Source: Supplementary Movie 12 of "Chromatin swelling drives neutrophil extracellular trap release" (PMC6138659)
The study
The authors activate neutrophils isolated from the blood of healthy human donors so that they form NETs (the release of their own DNA), and follow single cells by fluorescence and atomic force microscopy to study the physical basis of the process.

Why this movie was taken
Temperature was varied as an inhibitor-free way to test how much the process depends on enzyme activity. All cells received 100 nM PMA. Three panels show separate fields: 23.5°C (left), 37°C (middle), 40°C (right). The only label is the DNA stain Hoechst 33342, shown in grey, so only chromatin is visible; the cell membrane is not labelled. Wide-field fluorescence, given in the methods as one picture per minute. Each panel has its own printed clock (h:min:s): all read 00:06:00 in the first frame shown; in the last, the left reads 05:56:00 and the other two 03:34:00, so these seem to stop earlier. Scale bars 30 µm.

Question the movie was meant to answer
Does temperature affect the appearance of chromatin in activated neutrophils over time, and if so, in what way?

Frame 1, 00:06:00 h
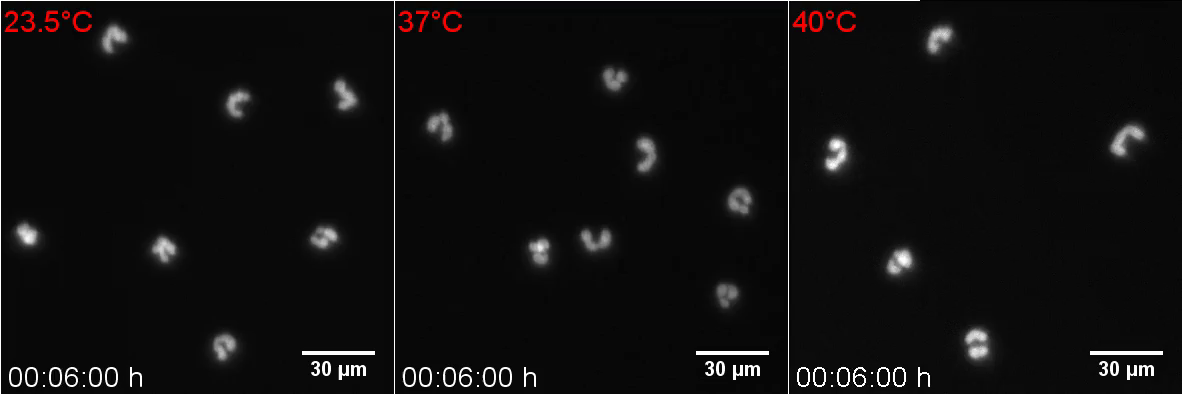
These are human neutrophils, short-lived white cells whose nucleus is divided into lobes joined by thin chromatin bridges, with most of the DNA packed as dense heterochromatin. PMA bypasses surface receptors and switches on protein kinase C. In other work, this drives the NADPH oxidase to make reactive oxygen species, and neutrophil elastase, freed from granules with the help of myeloperoxidase, then enters the nucleus and cuts histones [PMC5095114]. PAD4 can also citrullinate histones, but its need is disputed: a PAD inhibitor did not reduce PMA-induced NETs in human neutrophils in one study [PMC6046457]. As the chromatin loosens, the nuclear envelope fails, DNA swells through the cell, and it finally escapes through the ruptured plasma membrane as a NET that can trap microbes. Warming should speed the enzymatic steps, whereas swelling of already loosened chromatin should depend on temperature much less, so comparing the three fields may show which stage is enzyme-limited.

At six minutes, no cell has visibly begun this change. Hoechst shows compact C-, U- or clover-shaped nuclei about 10 µm across at all three temperatures, and in the 40°C close-up the lobes remain sharply bounded with dark gaps between them. Signalling has probably started, but it cannot be seen with a DNA stain. Brightness differences between fields may reflect staining or display, so they are not evidence of different compaction.

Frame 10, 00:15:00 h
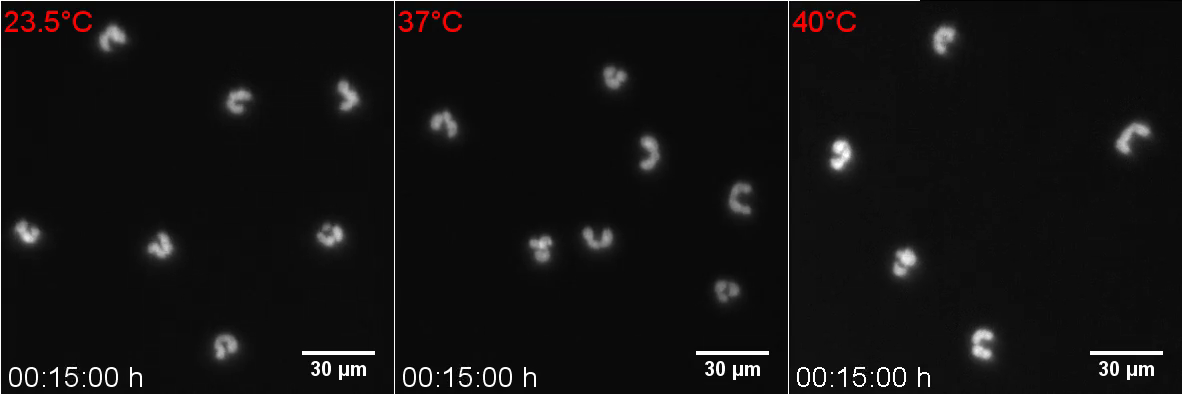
The neutrophils are still in the phase before their chromatin loosens, and temperature has not yet separated them: at 15 minutes the nuclei in all three fields keep compact lobes with dark gaps between them, and none has swollen or blurred. The lobes themselves are moving, however. One nucleus at 37°C opens from a near-closed ring into a C over several minutes, one at 40°C changes from two facing bars to a C joined on one side, and some nuclei at 23.5°C also shift their lobes.

Such movement suggests that the cytoskeleton is still pulling on or turning a flexible, intact nucleus, perhaps as the cells spread and change shape after PMA, though neither cytoskeleton nor membrane is labelled. Rotation in a projected image could account for part of it. The oxidase and granule enzymes may already be active, but any chromatin modification is too small to show here, even at 40°C.

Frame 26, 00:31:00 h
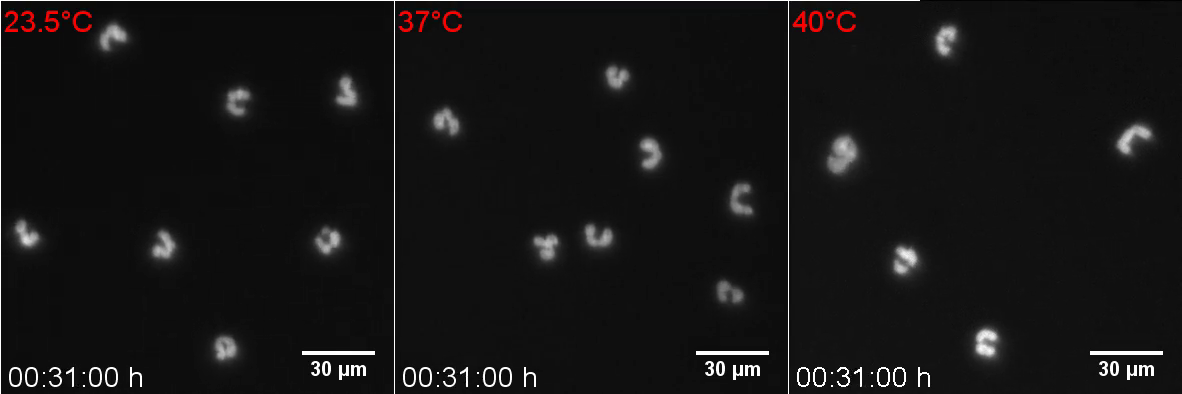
The first neutrophil has begun to loosen its chromatin, and it is in the 40°C field. Its nucleus keeps compact, bright lobes until 28 minutes, then by 31 minutes is wider and dimmer, with softened, mottled lobes still partly recognisable. Dimming with expansion fits the same DNA filling a larger volume. A shift out of focus could mimic this, but its neighbours stay sharp.

A long quiet period followed by a change within about three minutes suggests a threshold: enzymes probably weaken histone-DNA contacts and the nuclear lamina unseen, until the packed chromatin can swell under its own entropic and electrostatic pressure. Whether the envelope has already broken cannot be told from Hoechst.

The other four nuclei at 40°C and all seven in each cooler field remain lobed, with only small rearrangements such as lobes shifting at 23.5°C. This early start fits heat shortening the enzymatic phase, but one cell could simply reflect cell-to-cell variation.

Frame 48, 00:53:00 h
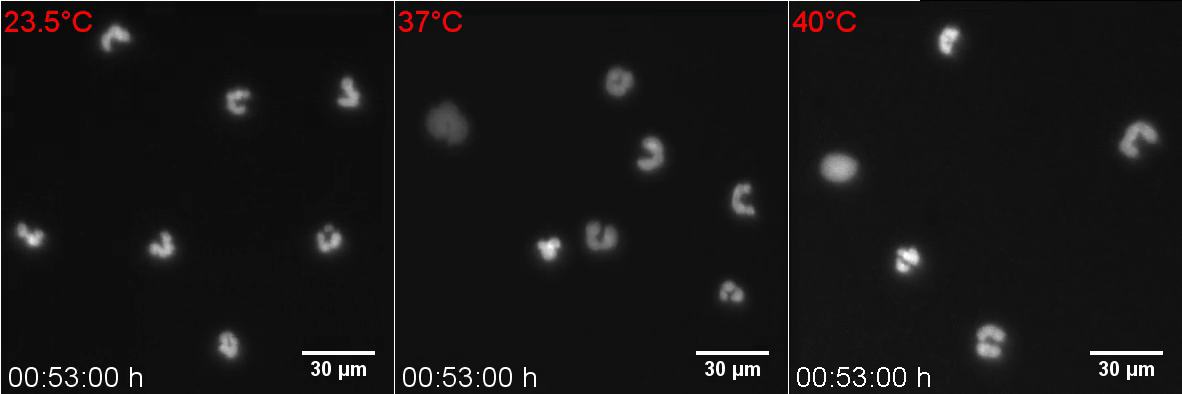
Chromatin is now loosening in both warm fields but not at 23.5°C, where all seven nuclei keep compact lobes; this supports an enzyme-limited lead-in. At 40°C, the first neutrophil lost its lobes by 35 minutes and its DNA became a smooth oval, so the separate lobes merged within minutes of the first visible loosening. Two more of the five nuclei there are wider and dimmer by 53 minutes. At 37°C, one nucleus begins to swell between 42 and 46 minutes and becomes a faint, nearly lobeless disc. Two others have widened but keep their outlines, so swelling starts before lobes disappear. The 37°C and 40°C fields are still too close to rank from so few cells.

After 42 minutes, the first 40°C cell's chromatin became shorter, rounder and brighter. The cell is probably rounding up as its cytoskeleton and adhesion fail, stacking the DNA deeper along the light path, rather than repacking it. The still-bounded outline suggests that the DNA remains confined, probably by the unlabelled plasma membrane, and no NET release is visible.

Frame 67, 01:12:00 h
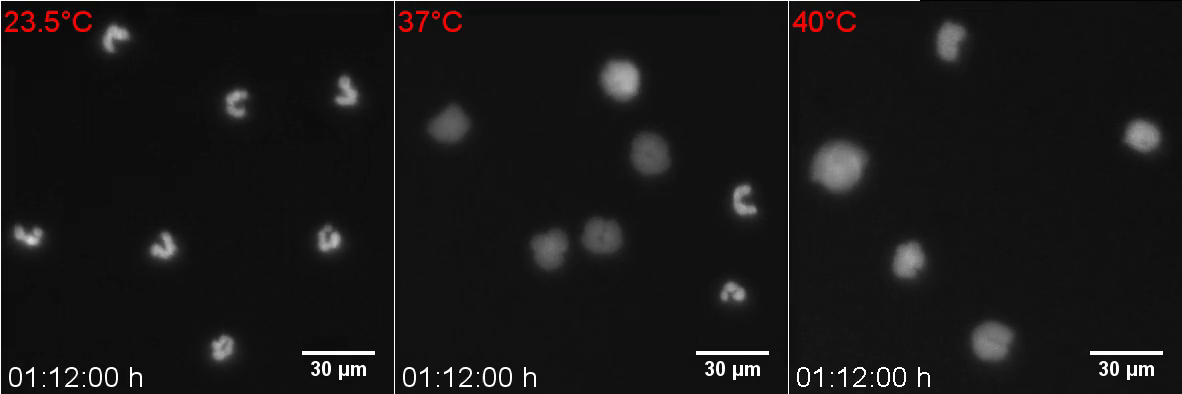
Chromatin decondensation has now spread to all five neutrophils at 40°C and five of seven at 37°C, while all seven at 23.5°C keep compact lobes. Uneven timing at 37°C shows that cells reach the threshold individually. One C-shaped nucleus there fills its gap and becomes a faint disc within about 9 minutes, then hardly grows, as if the swelling DNA has met a limit, perhaps the cell's own boundary.

A later, faster step also appears. The first 40°C cell's rounded chromatin expands between 59 and 66 minutes from about 15 to over 20 µm, and a 37°C nucleus, a small disc until 69 minutes, enlarges abruptly by 72. Both stay bright or brighten while spreading, unlike the earlier dimming, so dye binding probably rises as the plasma membrane becomes leaky or ruptures. This may be early NET release, but rupture is inferred because the membrane is unlabelled. Another 40°C cell and the first 37°C cell become smaller and brighter, consistent with rounding up beforehand.

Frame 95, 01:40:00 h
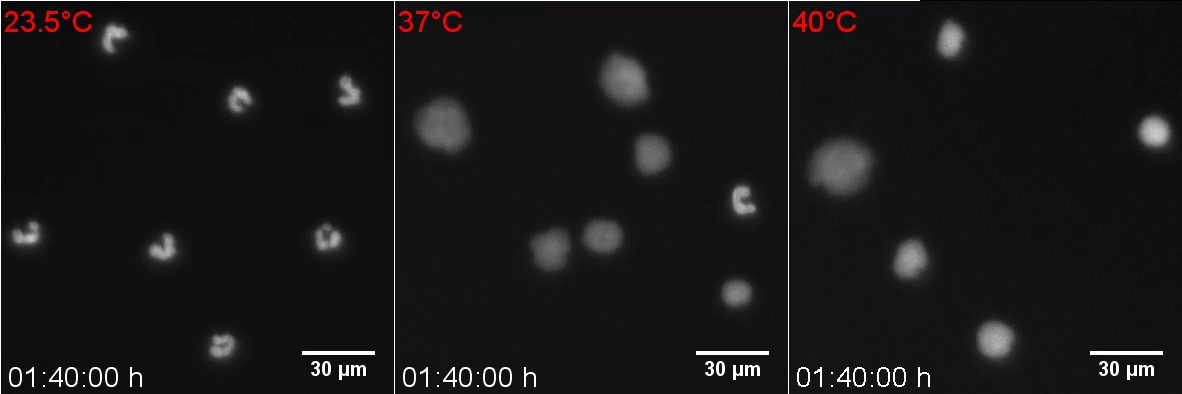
Neutrophils at 37°C now show that contraction precedes the second expansion. In one cell the faint, irregular chromatin draws into a brighter, rounder body about 15 µm wide by 86 minutes, then spreads from about 91 minutes to over 20 µm by 100. The drawing-in fits the cell rounding up around DNA already loosened. The spread fits failure of its boundary, probably membrane rupture, letting swelling chromatin escape. Total Hoechst signal seems to rise during this spread, consistent with freer dye access.

A sixth 37°C nucleus loosens between 81 and 86 minutes, then shrinks into a lobeless disc; one of the seven keeps its lobes. At 40°C, the expanded chromatin dims and widens slightly, while the other four cells round up or stay compact without bursting. Heat therefore has not clearly hastened this late step, though numbers are small. All seven nuclei at 23.5°C remain lobed, still held before decondensation.

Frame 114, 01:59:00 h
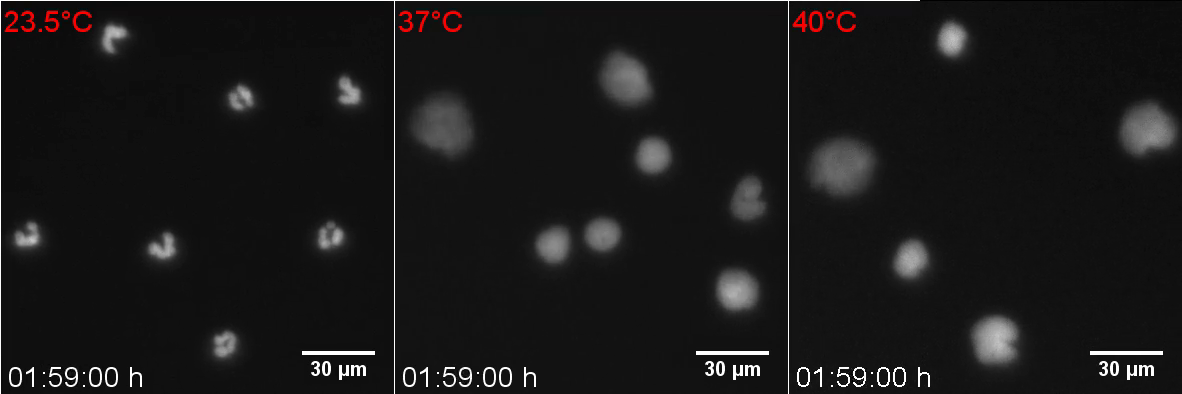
Three more neutrophils go through the abrupt second expansion, which fits confined chromatin being released as a swelling gel. At 40°C, one rounded body about 12 µm wide jumps to nearly 20 µm between 100 and 103 minutes, then only creeps outward and dims; a second expands between 106 and 110. Fast release followed by slow relaxation suggests stored swelling pressure, probably freed by membrane rupture. Both spread DNA masses keep a notch in their edge, perhaps where a cell remnant obstructs them.

At 37°C, the sixth nucleus to loosen expands between 116 and 119 minutes, overtaking cells that loosened earlier but are still rounding up. Time to rupture therefore varies separately from time to loosening. The last lobed 37°C nucleus swells and dims between 106 and 110 minutes, with its lobes still recognisable at 119.

Three of five cells have now expanded at 40°C and three of seven at 37°C, too close to rank. All seven at 23.5°C remain lobed.

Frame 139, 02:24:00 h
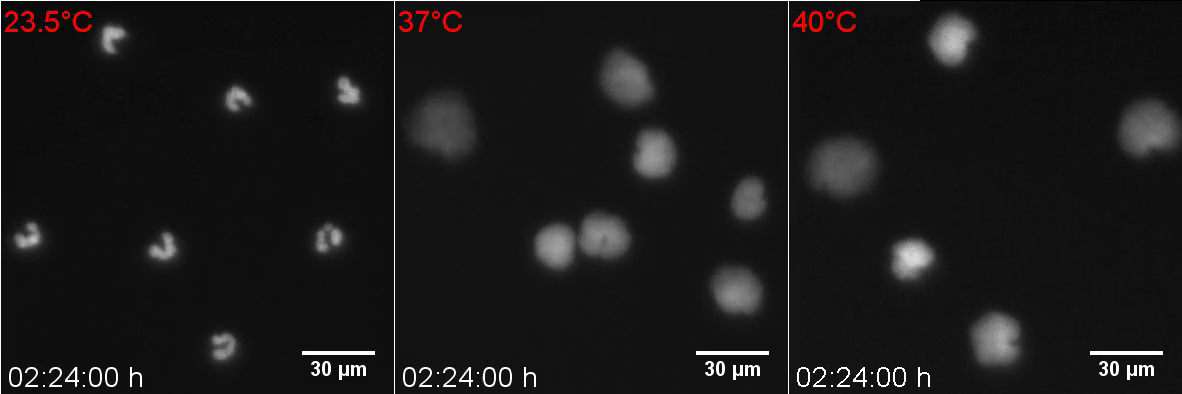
Neutrophils in both warm fields are now nearly all through the abrupt release step. At 37°C, three rounded cells held their chromatin at about 14 µm until one expanded at 134–136 minutes to nearly 20 µm, the second at about 140, and the third began at about 144. At 40°C, one expanded at 131–133 minutes, and the last brightened and became ragged between 140 and 144. A steady size followed by a jump fits swelling chromatin held by the cell boundary until it fails, though that boundary is unlabelled. Notches and a dark internal spot in the spread DNA may mark cell remnants.

All five cells at 40°C and six of seven at 37°C have now begun or completed this expansion, with overlapping timing, so any gain from 3°C extra is small here. The remaining 37°C nucleus has mostly merged its lobes but keeps a notch and stays about 15 µm wide, neither contracting appreciably nor bursting. At 23.5°C all seven stay lobed, one merely opening into a C, so these cells are still alive enough to move their nuclei or are simply rotating.

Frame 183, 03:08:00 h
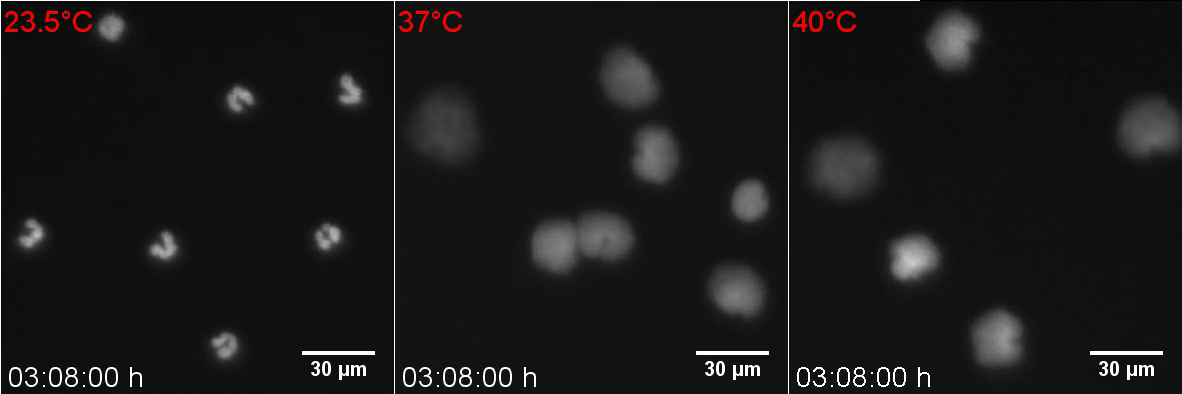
At 23.5°C a neutrophil has begun to loosen its chromatin, so cooling delays this step rather than blocking it. Its C-shaped nucleus dims and widens from about 147 minutes, mostly within 11 minutes and while the C is still open. The gap then fills, leaving a smooth, nearly lobeless disc about 11 µm wide by 188. The other six keep their lobes. First loosening therefore comes nearly two hours later than in the warm fields, as expected if slow enzymatic work sets the lead-in, though cold could also slow PMA signalling. Losing the lobes takes over half an hour here, against minutes in the fastest warm cells, so the transition itself may still depend on temperature.

The warm fields are mostly in slow relaxation. The last 40°C cell's chromatin finishes most of its modest expansion by about 154 minutes and then grows only slowly. Older spread DNA dims, and its total Hoechst signal falls too, so thinning alone does not explain it; bleaching of exposed dye or loss of DNA could contribute. At 37°C, two touching DNA masses creep outward. The last cell there becomes rounder and loses its notch without a jump, so it probably remains confined.

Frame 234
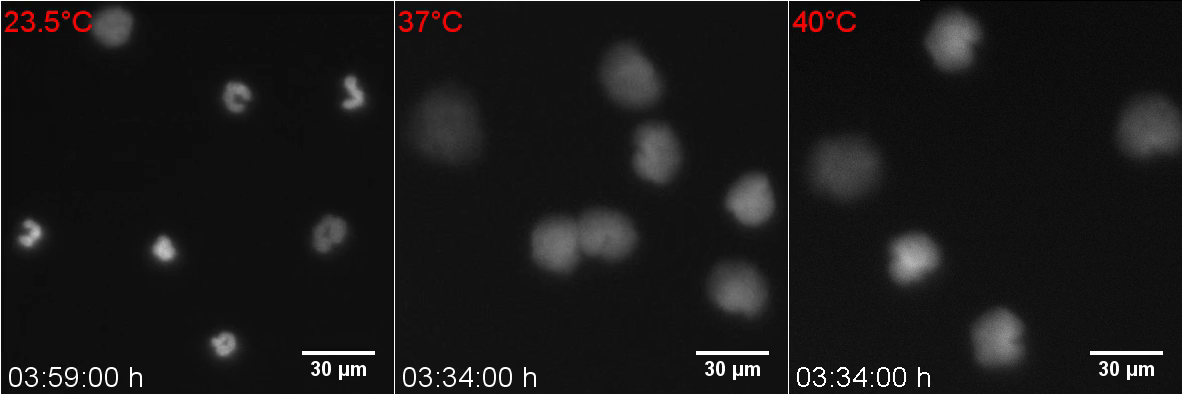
The last confined neutrophil at 37°C has now released its chromatin, so all seven there have made the abrupt second step. Its DNA held at about 15 µm until 203 minutes, was wider and brighter by 205–206, and was over 18 µm with a ragged edge by 214. This supports the earlier reading that it was still confined, probably by its membrane. The other warm cells barely change, and both warm fields stop at 03:34, so their later stillness is not biological.

At 23.5°C, the first cell probably makes the same release. Its nearly lobeless chromatin holds at about 11 µm until 201 minutes, jumps to about 14 µm by 204, then creeps outward. It dims for one frame as it spreads, then brightens, and its total Hoechst signal ends about half as high again. Warm cells show this jump with added signal, so membrane failure with freer dye access is likelier than further swelling inside the cell. It came about 55 minutes after loosening began, within the warm range of roughly 30 to 100.

A second nucleus opens into a C, then widens and dims from 222 minutes, its lobes still recognisable by 239. A third, also C-shaped, starts to widen and dim from about 230. A fourth draws its lobes into a small, bright clump, perhaps through cell rounding or rotation. Three others stay clearly lobed, so cold also leaves onset staggered between cells.

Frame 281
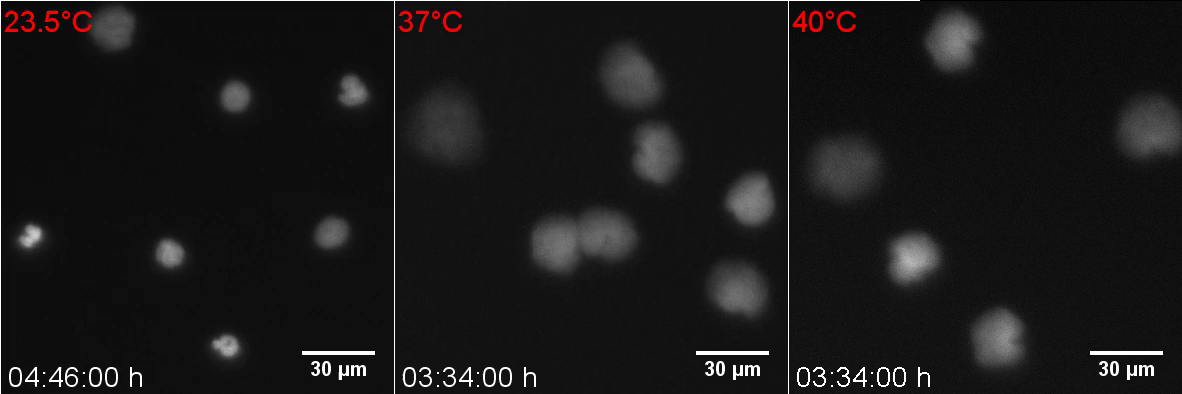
At 23.5°C most neutrophils have now crossed the threshold into chromatin loosening, so the cold mainly lengthens the lead-in. Five of seven nuclei have loosened, against three at the last note. One C-shaped nucleus fills its gap mostly between 239 and 255 minutes, becoming a dim disc whose last central dark spot fades by about 273. The main widening takes about 11 to 17 minutes in these cold cells against 5 to 11 in the warm ones. That twofold slowing is small beside the hours added to the lead-in, and fits swelling driven largely by the chromatin's own pressure once enzymes have freed it. Another nucleus widens and blurs from about 257 minutes and still keeps a notch, so pace varies between cells.

The small bright clump stays compact until 256 minutes, then widens and dims, so drawing together came before loosening there. Two already lobeless nuclei later become slightly smaller and rounder, probably as their cells round up. No abrupt release is visible in this interval at 23.5°C. Two nuclei remain compact, and one of these draws its lobes into a tighter, brighter clump after about 272 minutes. The warm panels are frozen.

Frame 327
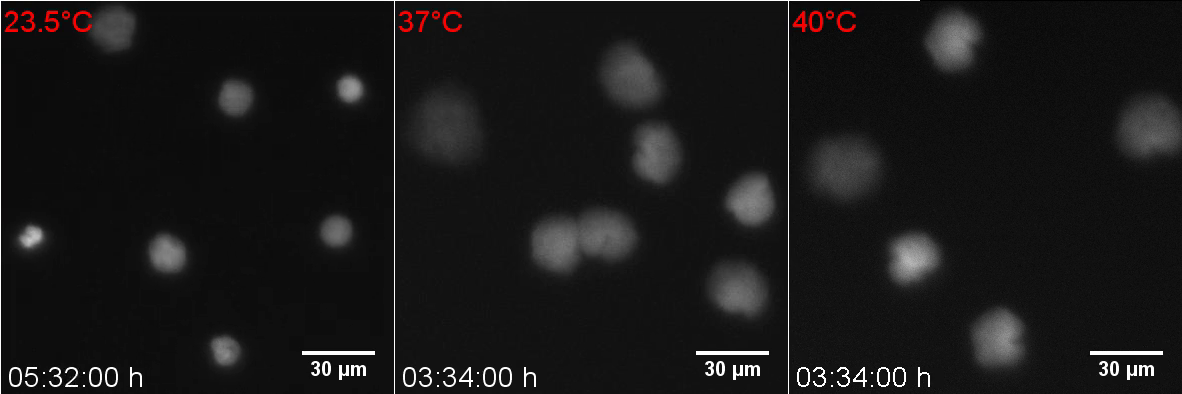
At 23.5°C, a second neutrophil makes the abrupt expansion, so cooling postpones this step on the clock but does not abolish it. One cell's loosened chromatin first draws into a smooth body about 11 µm wide, holds there until 324 minutes, then reaches about 14 µm by 327–330 with a bumpier edge. Its total Hoechst signal rises by about half, as in the warm cells, which fits failure of the confining membrane with better dye access. This came about an hour after the cell began to loosen, well within the warm range, so most of the delay lies before loosening rather than after it. At 332 minutes a neighbouring lobeless disc, steady at 11 µm until the minute before, also starts to jump. The largest DNA mass, already released, is scalloped and has crept to about 18 µm.

Other cells are at earlier stages. A notched nucleus loses its notch by about 317 minutes and becomes small, round and bright, probably as its cell rounds up. Another, ring-shaped with a side lobe, widens and dims from about 295 minutes as its lobes merge. Only one of seven stays compact and lobed.

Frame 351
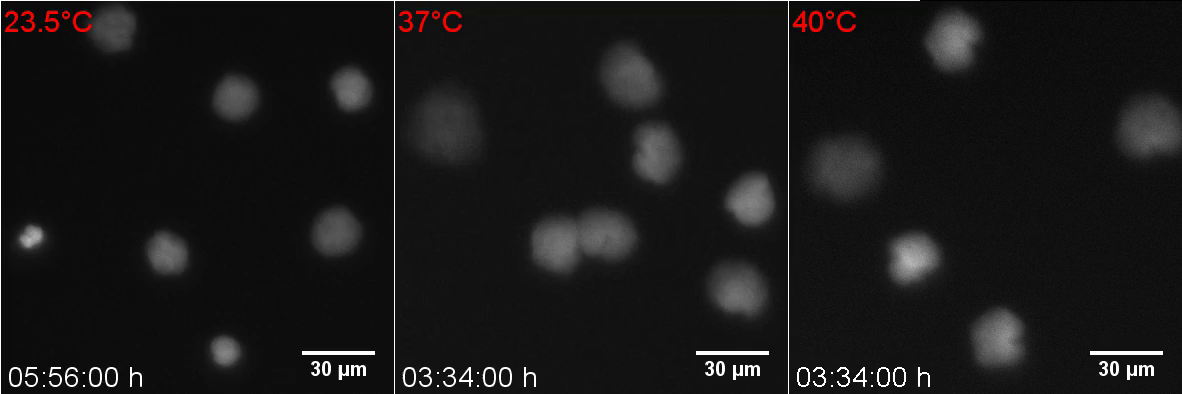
Neutrophils at 23.5°C now go through the release step in quick succession, and once it starts it is as fast as in the warm cells. The disc that had just begun to jump goes from 11 to about 15 µm by 335 minutes and creeps to about 17. The small, bright, rounded chromatin body jumps from about 10 to 14 µm between 332 and 336 minutes. Another smooth body holds at about 12 µm until 338, is over 16 by 340, then creeps to nearly 19. All three gain more than half again in total Hoechst signal, mostly within two minutes, consistent with better dye access after membrane rupture.

Cold thus delays loosening by hours but does not visibly slow the final expansion. The five cold cells that released did so about 55 to 117 minutes after they began to loosen, overlapping the roughly 30 to 100 minutes of the warm cells. This fits slow enzymatic preparation followed by swelling driven mainly by chromatin's own pressure, though the membrane is unlabelled.

The last nucleus to loosen has merged its lobes into a smooth disc about 11 µm wide without changing much in size or brightness, so it probably remains confined. One of seven remains a tight, lobed clump, so cell-to-cell variation persists to the end.

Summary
PMA drives neutrophils through a slow lead-in before their chromatin changes form. Enzymes probably weaken histone-DNA contacts and the lamina unseen, until packed chromatin swells under its own pressure. Lobes then widen, dim and merge within minutes to tens of minutes. In many cells the lobeless DNA becomes smaller and brighter, probably as the cell rounds up, holds its size, then expands abruptly within a few minutes while total Hoechst signal rises about 1.5- to 2.6-fold. This probably marks membrane rupture and NET release: in the study's companion movie with a membrane label, Hoechst signal rises just as a gap opens in the membrane.

Loosening began between about 29 and 61 minutes at 40°C (five of five cells) and 41 and 106 at 37°C (seven of seven). Abrupt expansion began at about 61 to 144 minutes at 40°C and 70 to 205 at 37°C. At 23.5°C, six of seven cells loosened, from about 147 to 295 minutes, and five released, the first at about 202 and the others between 325 and 341. One cell stayed compact and lobed at 05:56.

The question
Yes: temperature strongly affects when chromatin decondenses, while its changes in form are broadly similar. At 01:59 all seven 23.5°C nuclei are lobed, whereas every warm nucleus has loosened. Median loosening time is about 50 minutes in both warm fields and over four hours at 23.5°C. Later steps depend on temperature much less. The first widening is about twice as slow in the cold (11–17 minutes against 5–11) and tends to be smaller. The wait from loosening to release overlaps at all three temperatures (about 55–117 minutes at 23.5°C, 29–99 at 37°C, 32–83 at 40°C), and the release jump takes only minutes everywhere. The movie answers clearly for cold versus warm, but only partly for 37°C versus 40°C, where timings overlap in few cells; in another study, an hour at 39.5°C did accelerate PMA-induced NETosis and raised reactive oxygen production [PMC6813732]. The movie supports an enzyme-limited lead-in without proving it: cooling could also slow PMA signalling, and no unstimulated controls are shown.

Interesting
First, DNA often contracts and brightens between two expansions, as in a 37°C cell at 66–100 minutes. Cell rounding, then membrane rupture, could explain this, and the membrane-labelled companion movies show both; I am fairly confident of the sequence, less of the cause in each cell here. Imaging membrane and actin dyes with a cell-impermeant DNA dye at each temperature would test it.

Second, loosening order does not fix release order: the sixth 37°C nucleus to loosen expanded by 119 minutes, before cells that had loosened earlier. Chromatin swelling and membrane failure may have partly separate controls. The observation is firm but rests on few cells; tracking many cells while perturbing actin or adhesion would test it.

Third, spread DNA often keeps a notch, and two neighbouring masses at 37°C touch yet remain distinguishable. Cell remnants may obstruct spreading, and the DNA may behave as a cohesive gel. This is tentative because overlap in wide-field images is ambiguous; confocal imaging with membrane labels, and DNase added after release, could test it.

